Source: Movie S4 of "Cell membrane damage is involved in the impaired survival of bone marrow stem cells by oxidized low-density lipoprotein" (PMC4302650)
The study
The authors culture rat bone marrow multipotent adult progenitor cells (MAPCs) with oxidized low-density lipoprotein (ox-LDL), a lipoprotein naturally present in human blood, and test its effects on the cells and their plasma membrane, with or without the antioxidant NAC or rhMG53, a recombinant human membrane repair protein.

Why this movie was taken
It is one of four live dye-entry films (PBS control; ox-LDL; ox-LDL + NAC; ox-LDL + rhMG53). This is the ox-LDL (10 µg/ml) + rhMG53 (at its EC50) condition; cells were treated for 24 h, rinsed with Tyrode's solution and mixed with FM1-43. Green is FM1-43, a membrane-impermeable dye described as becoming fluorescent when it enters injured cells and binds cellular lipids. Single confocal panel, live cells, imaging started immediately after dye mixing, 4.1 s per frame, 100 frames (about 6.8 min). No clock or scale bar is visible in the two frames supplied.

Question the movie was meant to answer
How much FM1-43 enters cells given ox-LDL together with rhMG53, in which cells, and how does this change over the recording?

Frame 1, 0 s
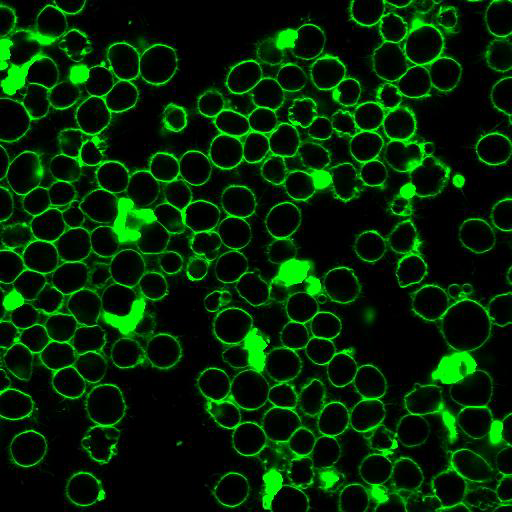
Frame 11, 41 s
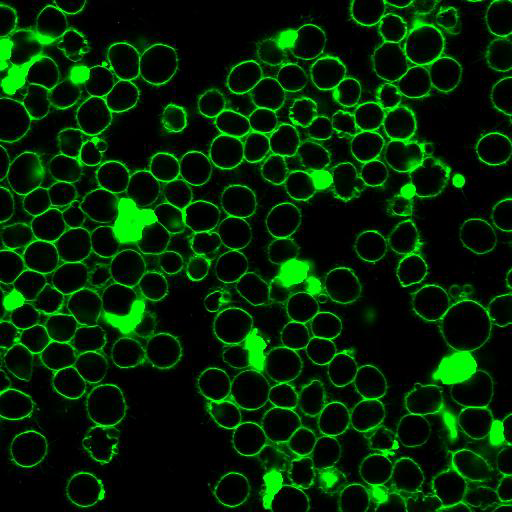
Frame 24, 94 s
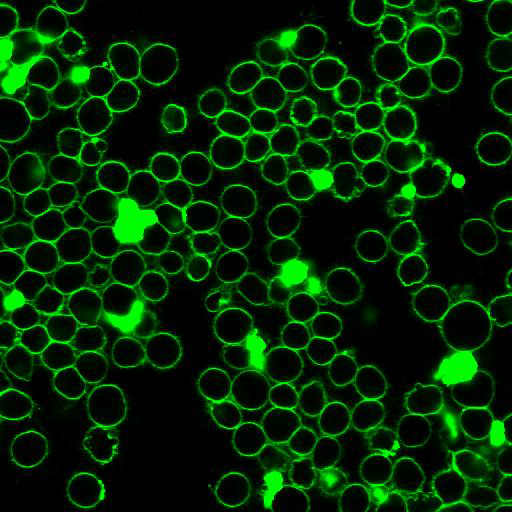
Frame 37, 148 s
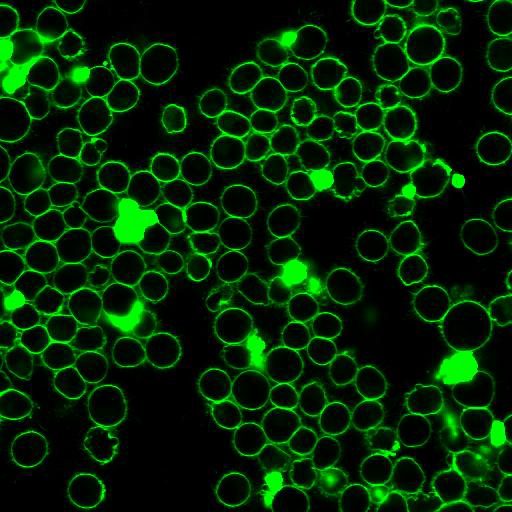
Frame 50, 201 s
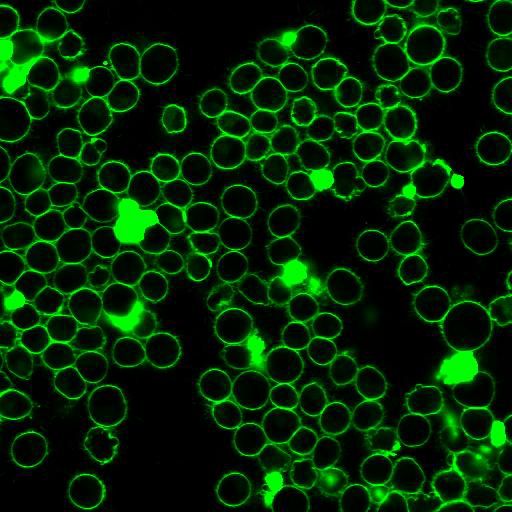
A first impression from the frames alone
A thick, strongly labelled membrane cap seems to build on one side of a dark-inside cell, next to a bright satellite. Seen: the cell starts as an angular ring with a few labelled spots on the rim facing a separate bright body. By roughly 200-250 s the outline is smoother and those spots have become a thicker labelled strand or cap reaching toward the satellite, while the interior stays mostly dark. Established: MG53-dependent repair is described as local delivery of vesicles to the inner face of a wound, and cells can also shed damaged membrane as vesicles. Inference: local membrane accumulation with a dark interior is what a plugged or shedding wound site could look like, and the notes name no such site. The satellite drifting against the cell, or a fold turning edge-on, could look the same.

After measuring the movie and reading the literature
Bright cap on a cell: probably focus drift
A dye-bright cap does sharpen on one side of one cell, but other bright patches appear and vanish over the same minutes and one similar cap forms without the repair protein, so it more likely shows the imaging plane shifting onto an existing bright structure than a cell patching a wound, although no focus stack exists to prove it.

The deciding test is missing: this is one optical plane, so a focus shift cannot be proved. What follows concerns one cell.

Oxidized LDL is reported to make these bone marrow cells leaky and rhMG53 to reduce the leak. FM1-43 outlines the surface and fills open cells. The first reader saw a dark cell with a bright cap growing beside a bright satellite and asked whether it was a plugged or shedding wound.

The change is in the pixels. The rim peak on that side climbs from 168 to about 250, the display limit, by frame 46; the opposite rim goes from 113 to 149 over the film. But a broad blurred band with a bright knot is there in frame 1. The satellite moves only 2-3 px and stays outside the cap.

The neighbours point to a shifting section. The bleb touching this cell and two hollow vesicles below blur away in place, 3 of 3 inspected. Another cell begins with a similar cap and loses it, 54 strongly bright pixels to 1 by frame 46. Between frames 2 and 50, 35 thick patches vanish and 13 appear, three of them the target's cap and satellite, with matching median half-times at frames 18 and 17; 47 of 48 do not return.

One test was mixed. Among 104 round cells, 23 outlines grow, 38 shrink and 43 hardly change. Cells lying at different heights could do this, but so could real shape change. I therefore put the focus reading at 72% and true rounding or folding at 18%. Losses outnumber gains, so bleaching or dispersal may add, and the rise of the opposite rim suggests some dye loading.

The repair reading is not supported. The dark interior is ordinary: its late rise, 8 to 13, exceeds only 28% of 138 dark regions, whose median goes from 7 to 15. One cell in the ox-LDL + NAC film, without rhMG53, gains a similar cap, 32 to 162 strongly bright pixels by frame 49. One cell suffices to show that rhMG53 is not needed for the appearance, but says nothing of how common it is. No wound, MG53 or phosphatidylserine is marked, so cause and mechanism are untested.

The paper's dye figures, 3B and 4C, and its supplement show whole-cell entry, and I found no caps. Published MG53 or annexin A6 gathering was defined by labelled protein at a known wound. Nothing biological is left as new: observation confirmed, repair not supported, probably an optical-section artefact, low interest. Rim patches in these films should not be read without a focus control.

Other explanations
1. Real cell rounding, or fold/bleb retraction gathering slack membrane on one side without a wound (about 18%). For: outline goes from angular to round in this cell and in the NAC cell; outlines change in both directions across 104 cells. Against: the adjoining bleb and the twin vesicles blur in place instead of retracting (3 of 3 hollow bodies inspected).
2. rhMG53-linked repair patch or membrane shedding (about 4%). For: bright body beside it, dark interior. Against: interior dye is ordinary (rise exceeds 28% of 138 regions), no focal entry seen before the cap, 1 similar cap without rhMG53, bright material already at frame 1. Wound, MG53 and phosphatidylserine are not labelled, so it is untested rather than excluded.
3. Satellite sliding over the rim (about 2%). Against: moves 2-3 px, stays outside; the cap brightens even at its far end.
4. Dye uptake into a static clump as main cause (about 4%; minor contributor likely). Against: 35 thick patches fade in the same period.
5. Display gain or lateral drift: not the main cause; global mean 40.2 -> 38.7 -> 42.9, lateral drift under 2 px and corrected.

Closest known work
Nearest opened: PMC4302650, same movie, whole-cell dye entry, no caps. PMC6933383 (opened, passages): same cells and FM1-43 assay with ox-LDL, NAC and rhMG53; reduced entry, no local cap in passages read. PMC5008374 (opened, passages): GFP-MG53 moves to a microelectrode wound in neuronal stem cells; rhodamine-rhMG53 overlaps annexin V in injured brain; differs because the wound is known and MG53 is labelled. PMC9431694 (opened, passages): annexin A6-GFP repair caps at laser wounds with FM4-64 measured; differs because the cap is defined by annexin at a known lesion. PMC10964951 (abstract only): phosphatidylserine rings at damage sites. PMC5943362 (abstract only): keeping focus is crucial in time-lapse. Left as new: nothing biological; only a caution about reading rim patches in these films.

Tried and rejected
Satellite sliding over the rim (rejected). Lateral drift or global gain (rejected). Unusual darkness of the interior (rejected). rhMG53 being necessary for the appearance (rejected on one NAC cell). Outline growth as a movie-wide sign of drift: did not support a uniform shift (23 grow, 38 shrink, 43 neither, of 104). Automatic patch counts in the other movies were not used, because dye-filled cytoplasm (ox-LDL, NAC) and crowded contacts (PBS) are counted; PBS gave 44 gains and 131 losses. In the NAC cell the fixed 'inside' box was crossed by the moving rim (69 -> 18) and was not used. Two slightly different patch filters gave 9/36 and 13/35 gains/losses; the direction is the same.

